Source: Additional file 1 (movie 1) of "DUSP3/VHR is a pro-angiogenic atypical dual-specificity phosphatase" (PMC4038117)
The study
The authors lower DUSP3 with siRNA in primary human umbilical vein endothelial cells (HUVECs), and also make mice lacking the Dusp3 gene, to test whether this phosphatase has a role in angiogenesis.

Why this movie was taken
It is the control of a pair used to follow cell behaviour over time in an in vitro angiogenesis assay; the companion movie shows cells given siRNA against DUSP3. Here HUVECs were transfected with non-targeting siRNA (siCTL), and 72 h later seeded on a layer of solidified Matrigel in a chamber slide, which was moved at once to a Nikon A1R microscope at 37°C and 5% CO2. Single panel, grey transmitted light (the paper calls it phase contrast), no fluorescent marker. One image every 10 min; the caption gives 16 h in total, the main text 12 h, and the file's frame count fits neither exactly. No clock or scale bar is visible in the frames supplied.

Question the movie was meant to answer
How do control endothelial cells behave over the hours after seeding on Matrigel, in shape, position and contact with one another?

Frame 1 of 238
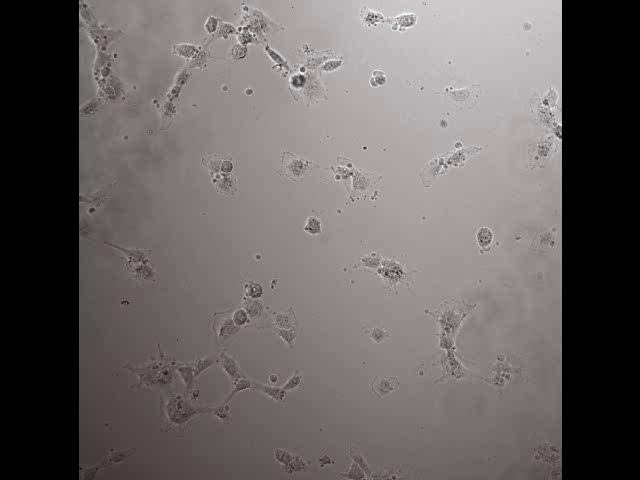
Primary human endothelial cells from the umbilical vein are settling on Matrigel, a soft gel rich in laminin and collagen IV. On such gels, endothelial cells are known to bind matrix through integrins, spread, pull with actomyosin, and migrate toward one another, partly guided by matrix strain; VE-cadherin then stabilises contacts and the cells align into cords around cell-free meshes. This happens within hours, so it depends on motility and adhesion far more than on division. Non-targeting siRNA leaves DUSP3 in place, so these cells set the baseline against which its loss will be judged.

The population has already attached and begun to assemble, so some time has probably passed since seeding. Many isolated cells are flattened, with thin ruffled or spiky margins that suggest active lamellipodia and filopodia, while a few remain round and either have not spread or are dying. Other cells have joined into pairs and short chains, and one group already encloses a small mesh, its members elongated and linked end to end by tapering processes. Most of the gel is still bare between these islands, so cells must extend or travel to connect them. The small round bodies on and around cells are probably blebs or apoptotic debris, though no viability marker can confirm that.

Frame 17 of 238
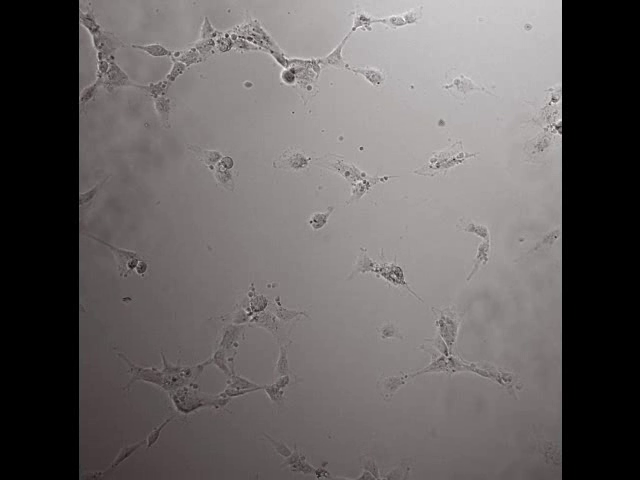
The endothelial cells are joining separate islands into a network, mainly by sending out processes that find a neighbour and then tighten. A cell of the upper cluster stretches across bare gel to a pair nearby, and the bridge thins and straightens, which suggests actomyosin tension on new contacts. Similar links close a second, larger mesh beside the first, tie the upper cluster to the cord next to it, and add a lone cell to a short chain, making a three-armed junction. Sparse central cells lengthen but mostly stay isolated, probably because few neighbours are within reach.

Some cells also divide, which corrects my reading of the round cells: at least one was in mitosis, splitting early into two daughters that respread and elongated while touching. A cell in the upper pair rounds up and divides too, just as the bridge reaches its partner. So control cells still proliferate during assembly, though the new links come mostly from extension and migration.

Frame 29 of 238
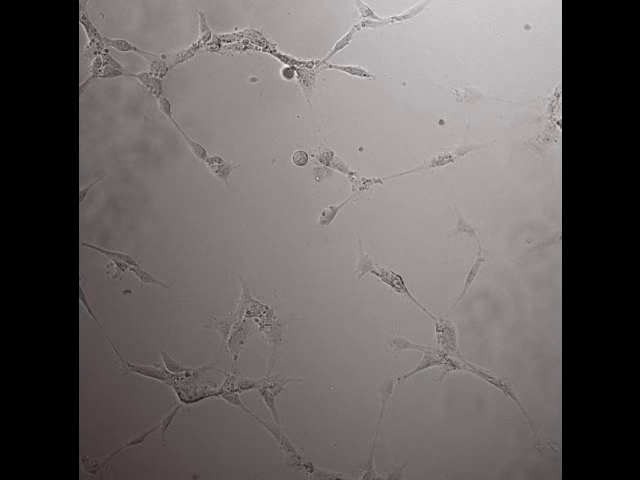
The endothelial cells are shifting from local clusters to a field-wide network, because thin processes now reach most isolated cells. The lowest cell of the upper cluster and a small group below it connect across bare gel; their bridge becomes a taut strand and the cells at its ends turn spindle-shaped, which fits contraction after contact. Two central neighbours also join the central pair early on, so these cells were less out of reach than I guessed. The three-armed junction sends long processes to cells beyond it, and the lower cluster gains links on both sides.

The network also remodels: the small first mesh loses a side as its shared wall pulls away from the left-hand cells, probably because opposing tension overcame that contact.

Rounded daughters near the left edge respread into spindles. A flattened central cell retracts into a smooth sphere and stays round, probably entering mitosis, though it has not divided and detachment remains possible.

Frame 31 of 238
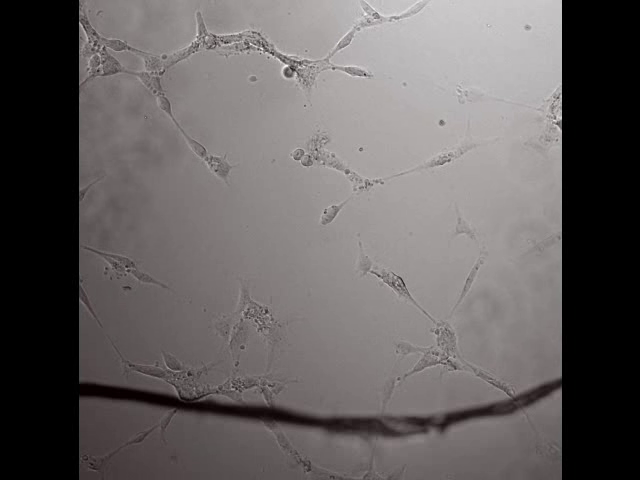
The rounded central endothelial cell has completed mitosis: where there was one smooth sphere, two smaller round daughters now sit side by side, one against the end cell of the central chain. This settles the earlier doubt about detachment or death. An actomyosin ring normally pinches the cell in two within minutes, which fits a split seen from one image to the next. Neither daughter has respread, so both probably still have to rebuild their matrix adhesions before they can add to the chain. The neighbouring end cell stays flat and keeps its hold on the chain; the ragged patch above it is a clump of floating debris, so it says nothing about protrusion.

Elsewhere the network keeps the same connections. The thick upper cord looks narrower and smoother-edged, consistent with its cells pulling tighter together, and the lower mesh stays open. The dark band across the lower cells is a stray fibre, not a new cord, and it hides some links there.

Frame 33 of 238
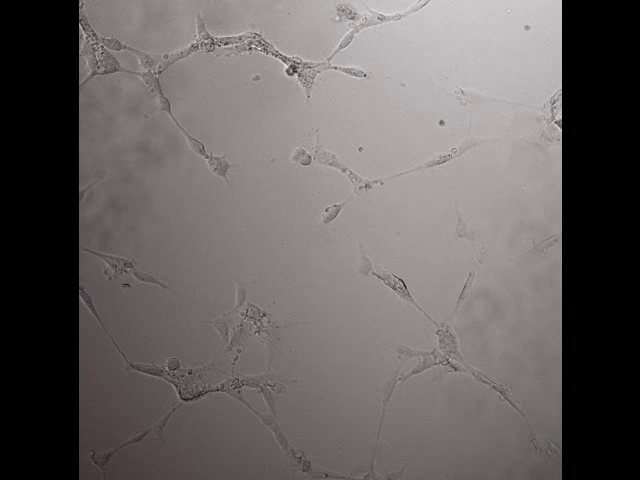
The endothelial network is still being tested by tension, gaining strong links and losing weak ones. In the arm running up from the three-armed junction, the spindle cell shortens and lets go of the cell beyond it, leaving only small vesicle-like remnants in the gap; its contraction probably outpulled a thin contact. The arm toward the lower right instead thickens, as cell bodies seem to spread or move along it. With the stray fibre gone, two strands are seen joining the lower cluster to the cord below, enclosing a small mesh.

At the central chain, the new daughters lose their crisp outlines and one broadens, probably the start of respreading. The flat end cell beside them sends a fine process upward, toward the upper cord, so it is probing the gap there.

A spindle cell on the lower cluster has rounded up, probably for mitosis, though detachment is possible. These changes appear together in one image step, so their order and speed cannot be read.

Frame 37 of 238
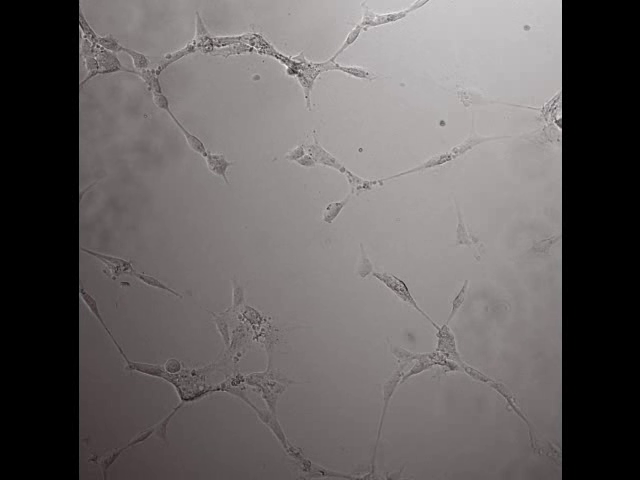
The endothelial cells are putting protrusions out into the remaining gaps, and the newest daughters have regained their grip on the gel. At the central chain, both daughters are now angular and flattened, lie against the end cell, and send a fine spike outward. Respreading has therefore begun in earnest, probably through new integrin adhesions, adding cells to the chain without a separate journey.

Several gaps narrow from both sides. The far end of this chain lengthens toward the right-edge cluster, which extends a faint process to meet it. The left-hand pair and the lower cluster also reach toward each other, and the upper junction's downward spike nears the central chain. No firm contact is clear yet; matrix strain or chemical cues could guide this, but chance probing remains possible.

The spindle that lost its upper neighbour shortens and broadens further, consistent with recoil after release. The round cell on the lower cluster is now a smoother sphere, which favours mitosis, though it has not divided.

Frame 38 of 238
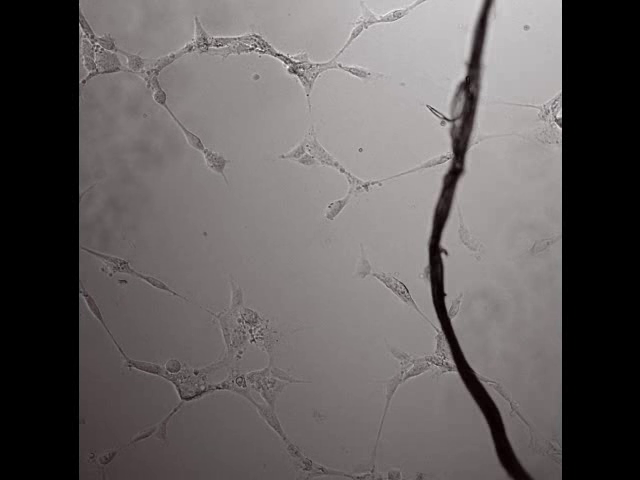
The endothelial cells turn one of the approaches I described into a probable link: the left-hand pair and the upper-left cell of the lower cluster are now joined by a fine, nearly straight strand where each had ended in a tapering tip. Its straightness suggests tension has already begun, though transmitted light cannot show whether VE-cadherin has sealed the contact. That target cell also closes up against its neighbours, so the upper part of the cluster is more compact, consistent with cells pulling together and strengthening their junctions.

The upper junction's spike has drawn out into a thin filament whose tip nearly meets the central chain's upward process, but a small gap seems to remain. One new daughter stretches a sharper process outward, continuing its respreading.

The round cell on the lower cluster is still undivided, so mitosis remains unconfirmed. A stray fibre now crosses the right side, so the central chain's approach to the right-edge cluster cannot be judged.

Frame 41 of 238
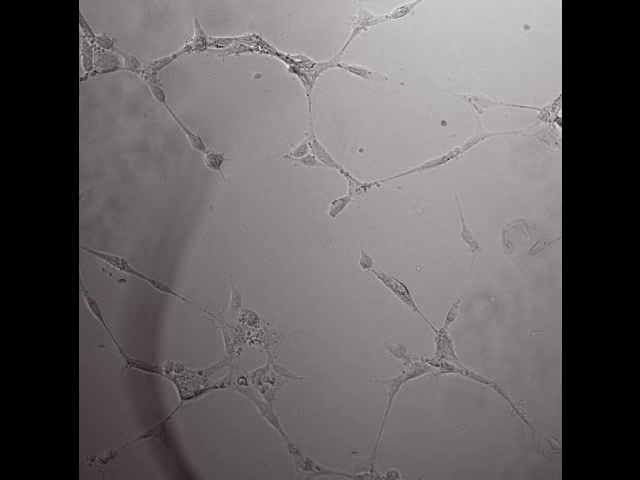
The endothelial cells have turned two approaches into apparent links, so the central chain now bridges the upper network and the right-edge cluster. The upper junction's spike and the chain's upward process form one continuous, thicker strand, consistent with cytoplasm and actin reinforcing a contact that began as a filament. With the stray fibre gone, the chain's far end also runs into the right-edge cluster's process, and a branch there rises toward a fan-shaped cell; the fibre hid when these joined. That cell and the spindle facing it still leave a gap, so the large mesh remains open.

Two smaller round bodies replace the sphere on the lower cluster, which supports completed mitosis. Their outlines suggest they have not respread.

The flat free-end cell above the lower-right cluster pulls in its broad protrusion and becomes compact, while its spindle neighbour's strand to the cluster holds. Retraction before mitosis or a failed probe could each look like this, and one image cannot choose between them. All this appears in one image step, so its order is unknown.

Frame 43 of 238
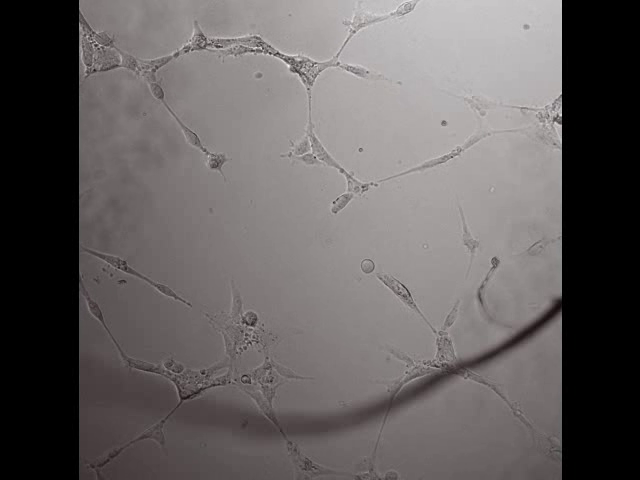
The endothelial cells keep probing across bare gel, but one new contact has failed. The strand between the left-hand pair and the lower cluster has parted, leaving a blunt tip on the pair and a short gap. The link I called probable was therefore not durable; tension probably outpulled an immature junction.

The free-end cell above the lower-right cluster is now a smooth sphere, slightly apart from its spindle neighbour. A smooth outline favours rounding for mitosis, but detachment or death remains possible.

Other gaps narrow: the upper-right spindle and the fan-shaped cell extend finer processes toward each other, and the isolated cell on the right sends one down toward the small spindle on the lower-right cluster. Neither pair clearly touches. At the far end of the lower-left strand, rounded cell bodies have lengthened along it, consistent with respreading; the triangular cell further along was already there. These changes appear in one image step, so their order is unknown.

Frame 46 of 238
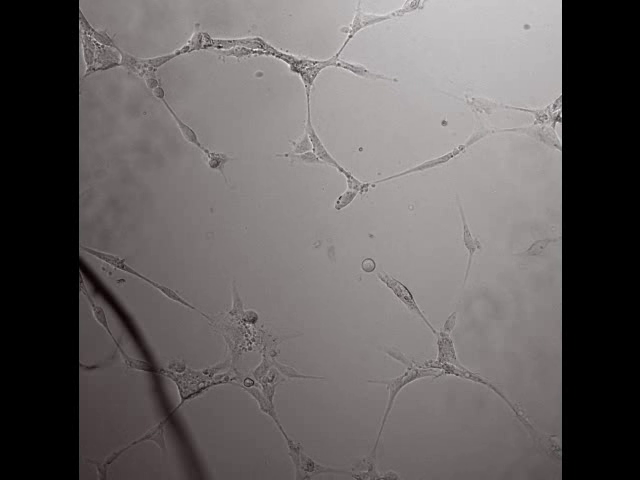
The endothelial cells have renewed a lost contact: the left-hand pair again sends a fine, nearly straight strand into the upper-left edge of the lower cluster, where a blunt tip had faced a gap. The earlier break was therefore not final. Both sides stayed close enough to probe again, though whether this junction will bear tension is still unknown.

In the chain hanging from the upper cord, an oval cell has become two small round cells stacked end to end, which points to mitosis. The chain stays linked above and below, so division can apparently occur inside a cord without breaking it.

The isolated right-hand cell lengthens its process toward the lower-right cluster, whose small spindle shortens; a faint trace between them hints at contact but does not establish it. The upper cord's spike has shrunk to a stub while the cell at its base becomes rounder, so the cell is probably drawing it in as it rounds, though a failed search for a partner is possible. The sphere near the lower-right cluster remains undivided, so its fate is still open. These changes appear in one image step.

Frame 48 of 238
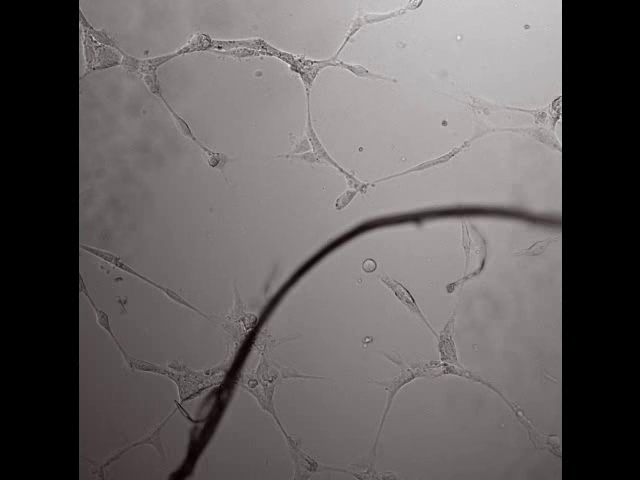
The two small round cells in the chain hanging from the upper cord are respreading: they have merged visually into one flattened, granular stretch, still tied to the cord above and the spindle below. This supports the mitosis I inferred, with the daughters rebuilding matrix adhesion in place, so the chain gains cells without losing continuity. The spindle below is slimmer, which fits the chain staying under tension.

The small spindle on the lower-right cluster has flattened into a triangular peak with a fine tip aimed at the isolated right-hand cell. That cell is narrower too, and the two are probably in contact or nearly so, but a stray fibre beside them prevents certainty.

The renewed strand from the left-hand pair still reaches the lower cluster, so it has survived one more image. The cell at the base of the upper cord's lost spike now looks rounder, perhaps an early sign of division. The sphere near the lower-right cluster is still undivided, but it has been smoothly round for only three images, about 20 min, which is well within an ordinary mitosis; detachment or death is not excluded.

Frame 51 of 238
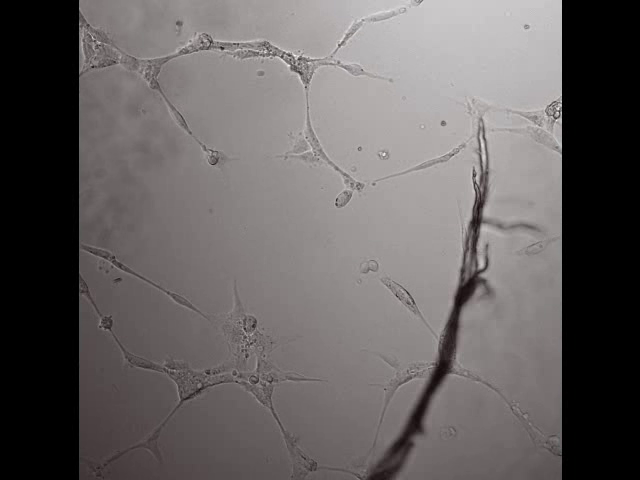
The sphere near the lower-right cluster has divided: two smaller, adjoining round cells now sit beside the spindle. It was smoothly round for only three images, which at 10 min each fits an ordinary mitosis. The daughters look paler and less crisp, perhaps beginning to flatten, but they have no visible link to the spindle yet.

In the lower-left chain, a spindle cell has rounded into a compact, knobbly body while strands on both sides still hold it. Rounding with surface blebs could be mitotic or apoptotic; the next images should separate these. The oval cell at the end of the central chain is also shorter and rounder, perhaps preparing to divide.

The bridge to the right-edge cluster now shows a small gap beside that central chain, probably a contact yielding to tension. The left-hand pair's strand still reaches the lower cluster, so that renewed link is lasting. These changes appear in one image step.

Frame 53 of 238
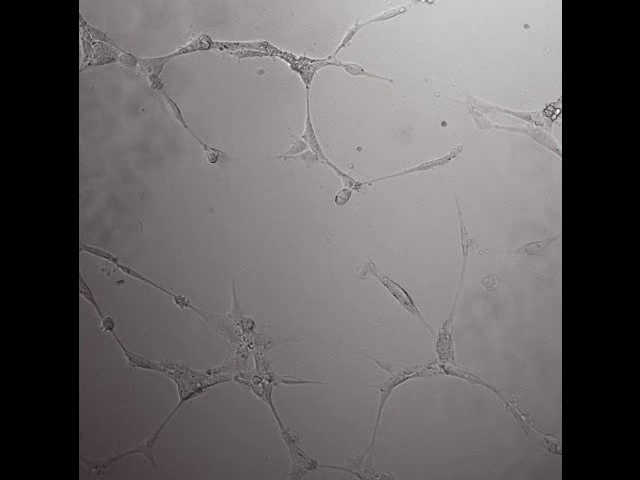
The endothelial cells trade one contact for another along the bridge to the right-edge cluster. Its spindle has rejoined the central chain, closing the gap I described, but now ends in a blunt, free tip short of that cluster. Pulling from the chain side probably outmatched the far contact, though a stray fibre previously hid that end.

The two daughters beside the lower-right spindle have flattened into thin, ruffled protrusions against its tip, so division has probably supplied cells that extend this branch. With the fibre gone, the isolated right-hand cell also proves to be joined to the lower-right cluster by a continuous strand.

In the lower-left chain, the knobbly cell is rounder but still fringed and undivided, so its fate stays open. A left-hand pair cell has rounded into a similarly knobbly body, while strands on both sides hold. At the right-edge cluster a dense, bubbly body stands out among flat cells, possibly a dying cell, though it lies at the edge of the field. These changes appear in one image step.

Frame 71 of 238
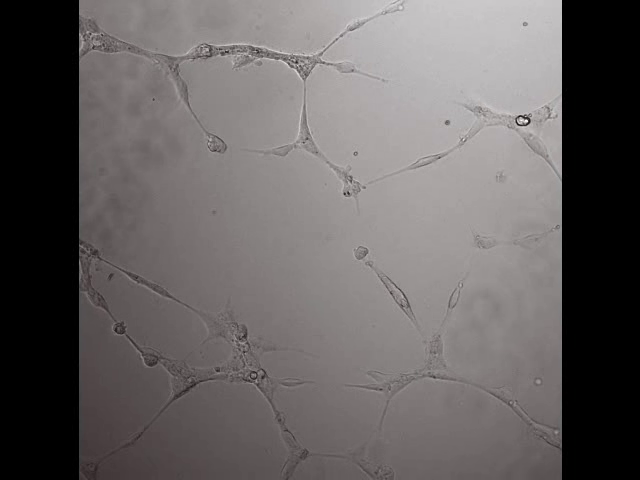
The endothelial cells consolidate connections already under load, while several new contacts fail. Early on, a fine process again spans the gap between the bridge's blunt tip and the right-edge cluster, and the link then holds while the cluster's paired strands draw together, consistent with traction zipping neighbours into one cord. The bubbly body there rounds into a compact, highly refractile ball that never spreads, so it is probably a dead cell carried on the cord.

Division continues inside the network. The oval cell ending the central chain divides first, its progeny later putting out a fine spike; a cell in the upper-left cord follows, then one at the lower-right junction, both respreading in place. The knobbly left-hand cell respreads within one image without dividing, so brief blebbing here need not mean death. The lower-left sphere stays round and undivided, so death or delayed mitosis is possible.

The isolated right-hand cell retracts its upward process, compacts, then joins its right neighbour as its lower strand fades. A filament briefly joins the hanging chain to the central chain, then parts, and the hanging chain's end cell rounds.

The daughters' protrusion at the lower-right spindle's tip first lengthens, then collapses within about 20 min into a knobbly ball, probably from lost adhesion or death.

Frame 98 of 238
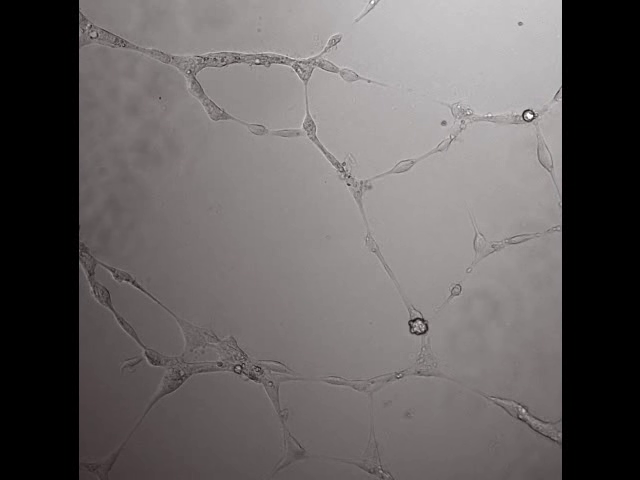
The endothelial cells are closing large meshes, because processes facing each other across gaps finally meet and hold. The hanging chain's rounded end cell shows two lobes, probably daughters, then flattens and joins the central chain's side process; the new mesh stays closed and its wall pulls straighter, consistent with shared tension. The lower cluster next connects to the lower-right cluster, and their facing tips become one taut strand.

On the lower-right branch, the spindle beside the knobbly ball dies, most likely by apoptosis: it roughens, bursts into a grape-like cluster of blebs in the next image, and within about 20 min condenses into a dark-rimmed, refractile ball that stays scalloped and never divides. The knobbly ball itself was alive, against my suggestion of death. Freed from that spindle, it is captured by the central chain's downward process, then elongates and reaches the lower-right branch. The lower-left sphere respreads without visible division after about two hours, so it too survived.

Late on, weaker links fail. A cell in the upper cord's outer arm first balls up and the arm then parts, so its own contraction probably broke it, while the right-hand cell's restored link to the lower-right branch thins into beads.

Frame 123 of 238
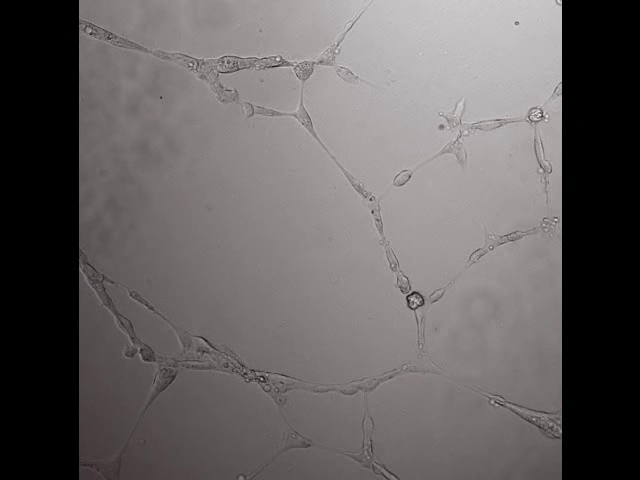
The endothelial cells now rebuild the network from within, dividing in place and moving along existing cords as well as reaching across bare gel. In the strand below the right-edge cluster, a swollen spindle becomes two round cells stacked end to end, then lengthens again by the next image; its lower process had beaded, and regrows afterwards. At the top of the hanging chain a sphere splits into two and flattens. The fan-shaped cell rounds, becomes bilobed and respreads in several directions, also consistent with division.

On the central chain, cell bodies shift down toward the lower-right branch; one stays round for three images with a bright line through its middle, probably a metaphase plate, then elongates without clearly separated daughters. The right-hand cell retracts its upward process and renews its lower link, so the beading I described was not a final break.

The scalloped dead cell stays undivided and unspread. Its neighbours still close around it, with the branch extending a process up to meet it. The upper cord's end cell regrows a long outward process, while the lower cluster's cord compacts and thickens, probably through contraction and cell movement along it.

Late on, the bridge spindle rounds up and its central-chain link nearly vanishes; the shrinking upper mesh also develops a gap.

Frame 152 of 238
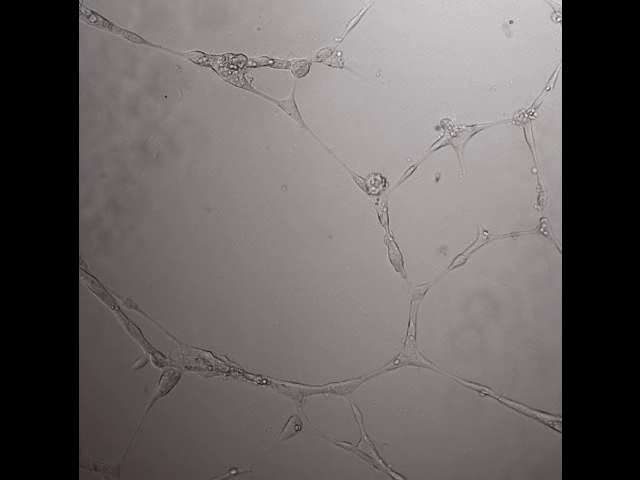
The endothelial cells are reinforcing loaded cords while weaker arms are lost. The rounded bridge spindle divides: in one image it becomes two ovals strung along the bridge, which then lengthen and rejoin the central chain, so a link that had almost vanished during mitosis is restored by the daughters. A swelling on the lower cord also becomes two rounded lobes and flattens, probably another division.

The upper mesh closes its gap, then shrinks as cells bunch on its left side, probably drawn in by shared actomyosin tension. At the lower right, the facing cell first recoils, then reconnects and becomes part of a thick, straight cord through a three-way junction. Below it, a cell loses its side link and retracts into a compact body, opening that mesh.

The scalloped dead cell shifts up the central chain, probably as a loosely held passenger, while cells below it approach the lower-right branch. Loose round cells also drift past, so the paler granular sphere now at the bridge junction may be a different one. The refractile ball at the right-edge cluster loses its bright rim and becomes a pale heap of vesicles, consistent with a dead cell finally leaking, while the cords still meet there.

The fan-shaped cell rounds into two lobes again; the lower one respreads and sends out a process, but a new division is uncertain.

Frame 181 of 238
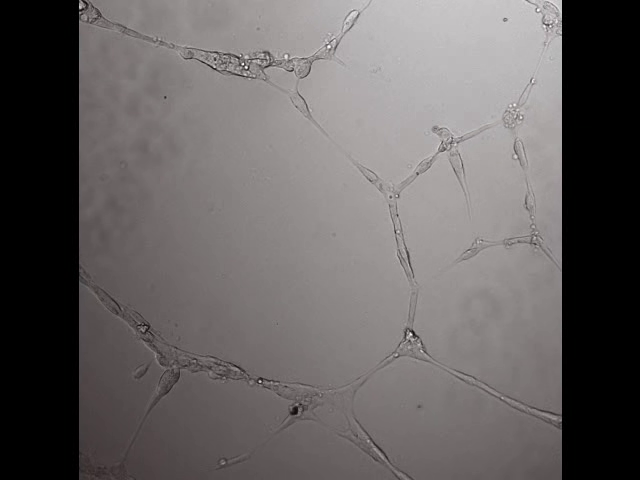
The endothelial cells merge neighbouring cords and fill a small mesh, while an under-supported arm fails and cells begin to die within the cords. The lower cluster's two left strands zip into one thicker cord. Below its main cord, the compact cell I described as retracted reconnects early, and flattened cells then fill the small mesh beside it with a thin sheet, probably by spreading along shared edges.

Early on, the right-hand cell's arm fades from the lower-right branch and retracts, reopening that large mesh. The triangular cell it leaves becomes a straight spindle, consistent with the remaining axial tension. The fan-shaped cell's downward process lengthens, and a cell body later occupies it, though it still has no partner.

A cell in the arm above the lower-right junction shortens, erupts into blebs and turns dark and refractile within about 30 min, and one on the merged left strand bulges, blebs and condenses the same way. Both start as attached, elongated cells, so apoptosis in place is likely. Other bodies are loose: a granular sphere leaves the bridge junction and a similar one appears up the cord, then at the upper cluster, and a refractile pair floats across the field. A dark body on the lower cord appears abruptly, so it may have settled from above.

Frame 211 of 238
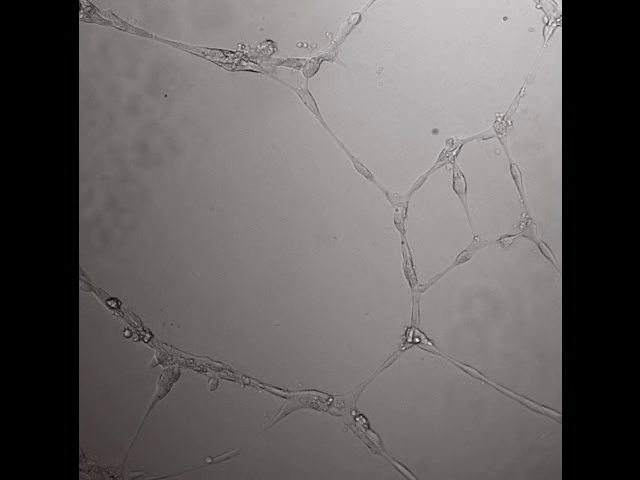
The endothelial cells close two small meshes at the right, because processes that had lost or lacked a partner now meet one. The fan-shaped cell's downward process touches the right-hand cell early, as that cell raises a peak to meet it. About the same time, the right-hand cell's faint arm regains the central cord. Both links hold; the arm thickens as its cell body shifts along it, and the strand below the right-edge cluster straightens, consistent with tension shared through the new loop. The failure of that arm was therefore only temporary.

The lower cluster shows the opposite trend: its thin sheet contracts into a narrower junction and its lower side strand fades. The small cell beyond now seems to reach the lower-left group instead.

Death continues in place. On the left strand another cell breaks into blebs and condenses into a dark-rimmed ball over about 50 min, beside the earlier body, and a dense body grows late on the lower-right cord. The dark body on the lower cord leaves early, which supports a loosely settled dead cell in that one case. The cords under all of them stay continuous.

